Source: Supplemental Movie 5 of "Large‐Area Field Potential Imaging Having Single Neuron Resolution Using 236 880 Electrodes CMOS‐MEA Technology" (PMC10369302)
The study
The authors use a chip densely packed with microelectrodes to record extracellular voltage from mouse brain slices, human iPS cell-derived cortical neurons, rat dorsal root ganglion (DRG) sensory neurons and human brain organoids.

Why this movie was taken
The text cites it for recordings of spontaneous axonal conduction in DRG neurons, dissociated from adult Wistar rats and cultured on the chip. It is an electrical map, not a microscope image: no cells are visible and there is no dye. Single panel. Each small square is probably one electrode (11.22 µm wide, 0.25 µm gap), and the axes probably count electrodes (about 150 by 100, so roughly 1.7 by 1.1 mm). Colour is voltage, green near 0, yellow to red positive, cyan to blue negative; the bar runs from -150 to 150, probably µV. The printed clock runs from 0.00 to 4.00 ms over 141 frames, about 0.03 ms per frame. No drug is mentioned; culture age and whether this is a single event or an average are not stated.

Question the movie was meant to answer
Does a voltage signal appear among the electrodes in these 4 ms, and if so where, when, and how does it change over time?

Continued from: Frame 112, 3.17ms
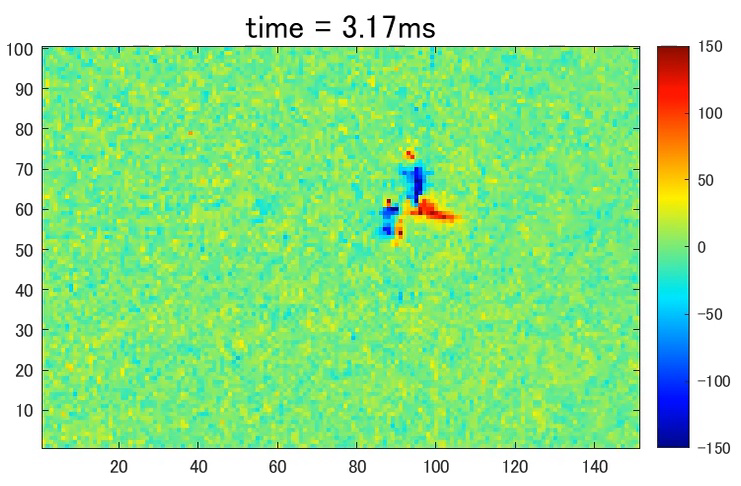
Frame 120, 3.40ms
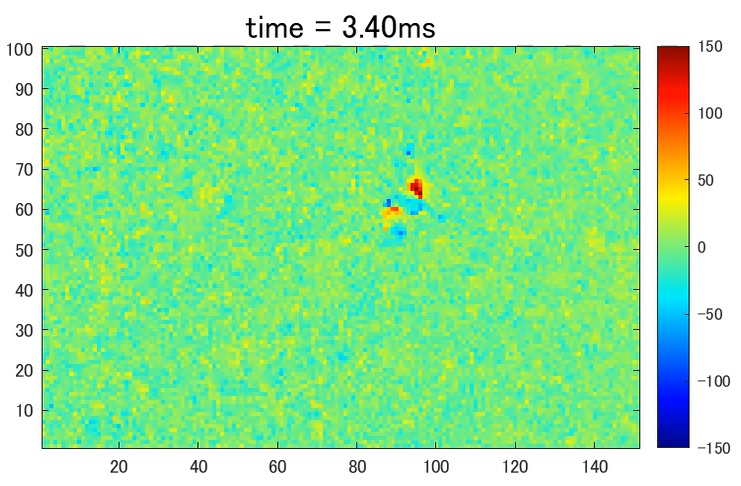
Both daughter spikes are dying out on the map, and repolarization of the DRG axon has followed the angled limb past the fork. Positivity withdraws from the parent, then moves up that limb, shrinking by 3.40 ms to a patch of about 35 by 60 µm, over membrane that was sink at 3.17 ms. That fits potassium efflux plus residual return current.

The angled limb's sodium sink detaches from the fork, advances roughly 30 to 40 µm and fades after 3.26 ms. Its last charging spot turns only weakly negative, with no charging beyond, so the axon may end, thin or leave the chip there; failure remains possible.

On the straighter prong, two small positive spots also turn negative, so they were probably charging. Meanwhile a sink near -150 appears beside the fork at 3.26 ms and weakens by 3.40 ms. The fork fired only about 0.3 ms earlier and should be refractory, so a fine branch doubling back is likelier than re-firing, though a current loop with the positive limb could contribute.

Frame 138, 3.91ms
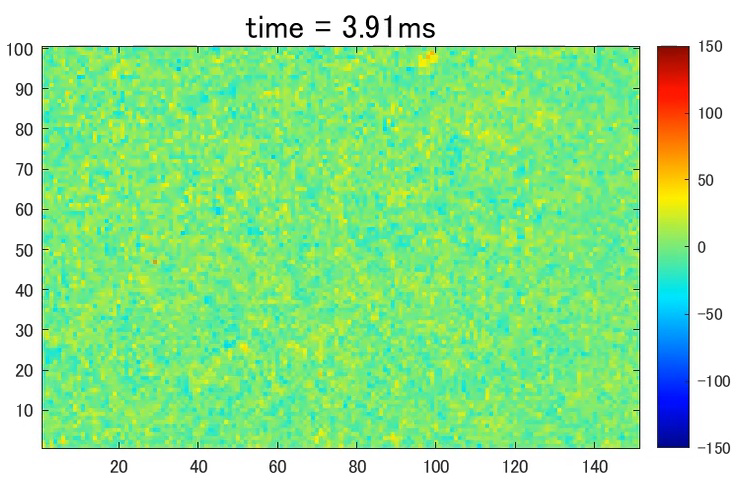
The DRG neuron's visible spike ends here. Repolarization on the angled limb runs down: its positive patch falls from beyond 150 to about 50 by 3.57 ms without moving on, as expected when potassium efflux and return current subside together. Only faint traces remain near the fork at 3.66 ms, and by 3.74 ms the axon has essentially returned to noise.

The sink beside the fork seems to shift about 35 µm by 3.49 ms, then fades from roughly -60 with no charging ahead. It now lies over the junction, which fired about 0.6 ms earlier, and the end of the parent shows a weaker negative swing at the same delay. A late after-swing of the voltage therefore explains it better than a spike in a fine branch; signal filtering could contribute. The straighter prong's small spots also fade, so neither daughter spike visibly continues.

The presumed soma does not fire again. Quiet here means little net membrane current, not proof that sodium channels have recovered. A weak positive patch of a few electrodes, far from the fork near the array's edge, grows to about 50 by 3.91 ms. The same electrodes have swung weakly both ways several times, so local recording noise is the likeliest cause.

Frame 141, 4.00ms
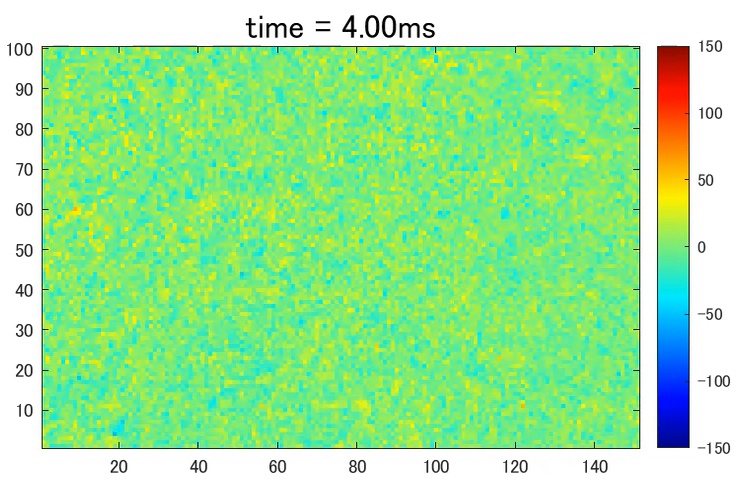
The DRG neuron stays electrically quiet to the end, with neither the soma nor any arm of its axon showing a new sink. At this point much of the membrane may still be refractory, and 4 ms is too short to tell whether the neuron fires repeatedly.

The weak positive patch near the array's edge holds at roughly 50 to 70 through 3.94 ms, shrinks by 3.97 ms and is gone by 4.00 ms. It resembles the weak positive and negative swings those electrodes made earlier, so it is probably local noise, and nothing shows an axon firing there. A few faint positive and negative electrodes elsewhere barely exceed the noise.

Over the whole movie, one apparently spontaneous spike left the presumed soma at about 0.65 ms, ran near 1 m/s through several turns, divided at two likely forks, slowed beyond the second and faded by 3.74 ms. Whether its last branches ended, failed or left the chip's reach remains unresolved.

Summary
Adult rat DRG neurons fire by opening sodium channels in turn along the axon. On this map a travelling spike is a negative sodium sink, with positive membrane charging ahead and, less securely, repolarizing behind. The array is quiet at 0.00 ms. A presumed soma pushes current outward from about 0.17 ms, then flips beyond -150 by 0.63 ms, and the adjoining axon fires at 0.66 ms. The spike runs near 1 m/s through tight turns and a loop that crosses its own path, where the sink weakens and recovers. At 2.03 ms it reaches a likely fork, and by 2.26 ms three sinks are moving away, one doubling back beside the parent. The longest arm keeps conducting at roughly 0.65 to 1 m/s, while the others fade by about 2.46 ms. A late, smaller spike near that fork appears at 2.51 ms and has faded by 2.91 ms. The longest arm divides at a second fork by 3.00 ms. Both daughters slow and fade, and the axon is back to noise by 3.74 ms, staying so to 4.00 ms.

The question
Yes, and clearly for where and when a signal appears. It starts as a stationary focus at 0.17 to 0.26 ms, travels from 0.66 ms, splits (2.14 to 2.26 ms and 2.91 to 3.00 ms) and is gone by 3.74 ms. The 2.66 ms frame shows sink and charging membrane side by side; 0.00 and 4.00 ms show quiet. The answer is only partial for cell identity and wiring: the soma, forks and axon links are inferred from voltage, some routes are ambiguous, and the movie cannot show whether endings failed or left the chip's reach. A faint negative mark precedes the main sink by about 0.5 ms along much of the route, so weak early or late swings may come from filtering or averaging, not extra spikes. The scale also clips at 150. Spontaneity rests on the source text, and averaging is unknown.

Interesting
1. The spike slows from about 1 m/s, faster than the 0.35 m/s mean reported for other cultured rat sensory axons [PMC9058065], to roughly 0.2 to 0.6 m/s at and beyond the second fork. Branching load or thinner daughter axons could filter which spikes get through. The slowing is fairly sure, the cause is not. Test: stain the same axons to measure diameters, and compare conduction over many spikes and at high firing rates.

2. A late spike leaves the region of the first fork about 0.5 ms after the fork fires, then dies. It could be the opposite arm's spike turning back past the fork, since that sink edges back by 2.43 ms and the late one emerges about 100 µm away on the fork side, or delayed entry into a fine branch or a neighbouring axon. Low confidence. Test: check whether its delay is fixed across events, then image or cut the limb.

3. The presumed soma is strongly positive for over 0.3 ms before its sink and again for about as long after. It may be charged by a spike begun elsewhere, or be depolarizing while pressed to the chip; the near-symmetry means filtering could also shape both phases. Moderate confidence in the sequence, low in the cause. Test: patch the soma while recording unfiltered voltage, and label axonal sodium channels.

